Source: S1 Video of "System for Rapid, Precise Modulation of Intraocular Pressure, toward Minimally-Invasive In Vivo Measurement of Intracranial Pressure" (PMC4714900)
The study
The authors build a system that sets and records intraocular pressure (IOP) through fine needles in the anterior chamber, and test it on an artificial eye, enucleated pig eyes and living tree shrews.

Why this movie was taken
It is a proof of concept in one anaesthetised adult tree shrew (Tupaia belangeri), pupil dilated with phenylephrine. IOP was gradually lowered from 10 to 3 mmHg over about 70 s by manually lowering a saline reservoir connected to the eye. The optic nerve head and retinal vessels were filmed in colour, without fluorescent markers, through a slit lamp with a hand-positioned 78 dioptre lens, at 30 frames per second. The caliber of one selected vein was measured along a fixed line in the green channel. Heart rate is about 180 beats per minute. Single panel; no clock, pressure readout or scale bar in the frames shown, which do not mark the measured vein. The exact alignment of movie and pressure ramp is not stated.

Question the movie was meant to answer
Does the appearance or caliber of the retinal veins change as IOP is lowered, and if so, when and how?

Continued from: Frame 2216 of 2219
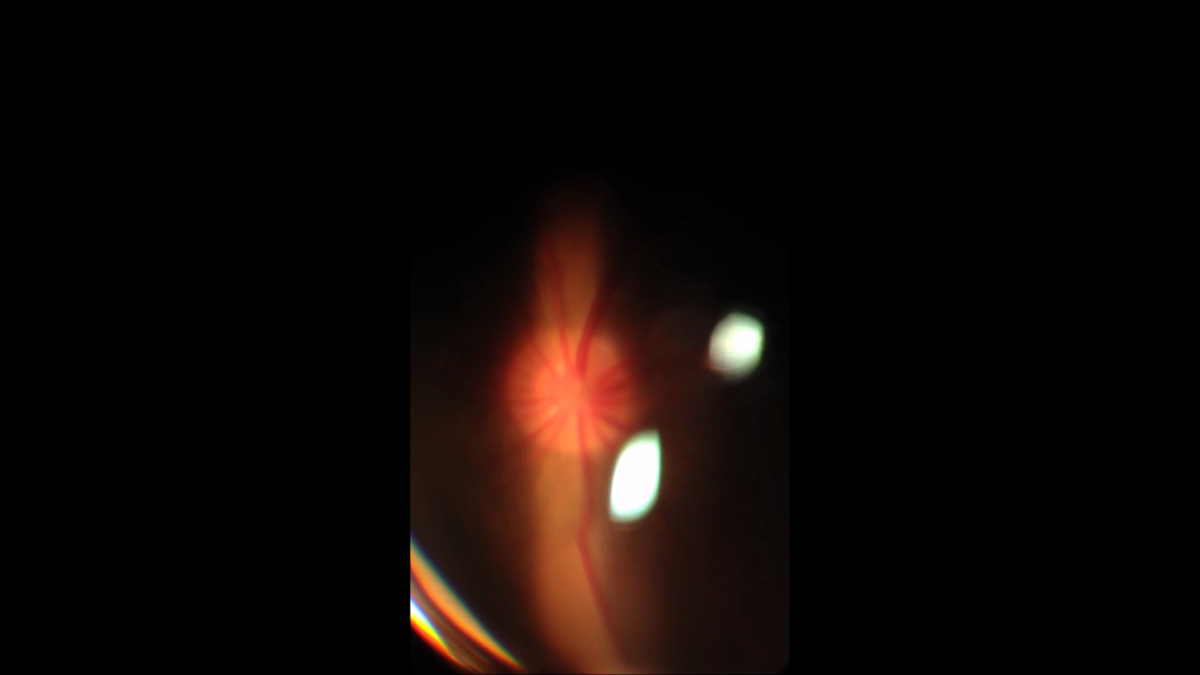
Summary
Retinal veins drain through the optic disc into the nerve, where cerebrospinal fluid surrounds their outflow. In human eyes, pressure inside them is close to that of the surrounding eye, and they may be partly collapsed near the disc centre (PMC12710786). Venous pressure can therefore follow falling IOP until downstream pressure stops it; further lowering should then open the exits. No synchronised pressure is shown, so the pressures here assume that the ramp began with the movie.

From 0 to about 37 s (10 to about 6.3 mmHg), all vessels kept their caliber. After a brief hint near 37 s, several vessels on the disc began to fill from about 41 to 43 s, peaked near 45 s, narrowed over 3 to 4 s, refilled within about 0.7 s at 49 s, dipped briefly at 52 s, and then stayed open with slight further widening. One vein-like trunk's exit changed most, becoming about three times as dark and 40% wider. Alternate vessels did not follow, so the responders are probably veins and the others arteries. Probably downstream pressure came to hold the exits open.

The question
Yes: veins appear to widen at the disc as IOP is lowered, late and in steps. The trunk's exit is slim in frames 1, 361 and 1181, fuller in 1316, broad in 1361, slim again in 1465, and broad from 1485 to 2216. That places the first opening at nominally 5.9–5.6 mmHg and the lasting one near 5.1, or up to 0.4 higher if the ramp started late. Several fine rim vessels follow the same course, and the angled vessel widens modestly on the disc, by about a fifth. Beyond the disc it shows no change outside focus and lighting. No secure beat-by-beat pulsation is present; once the exit is open, a width swing above about 3% at the heart rate should have been seen, but before that the faint exit could hide a somewhat larger one. The movie cannot identify the opening pressure as intracranial pressure, and I cannot say which vein was measured.

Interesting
First, the exits partly closed and reopened before staying open (frames 1361, 1465, 1485). The fall took about ten heartbeats and the reopening about two, so it was not the pulse. Near a collapse threshold, small drifts in venous pressure, downstream pressure or the hand-lowered IOP could do this. Confidence is high that it happened and low in the cause. Holding IOP in small steps while recording IOP, respiration and intracranial pressure would test it.

Second, responding and steady vessels alternate almost all round the disc (compare frames 1049 and 1525). That fits veins alternating with arteries, and it argues against focus. Confidence in the pattern is good; the vessel types are inferred. Fluorescein angiography would separate them.

Third, the response is largest where veins cross the disc and is not resolved in the angled vessel beyond it. A compressed exit may unfold easily, whereas a rounded upstream vein stretches little. Confidence is moderate, because uneven light limits measurement beyond the disc. OCT would measure the lumens, and changing intracranial pressure independently should shift the threshold if it sets outflow.

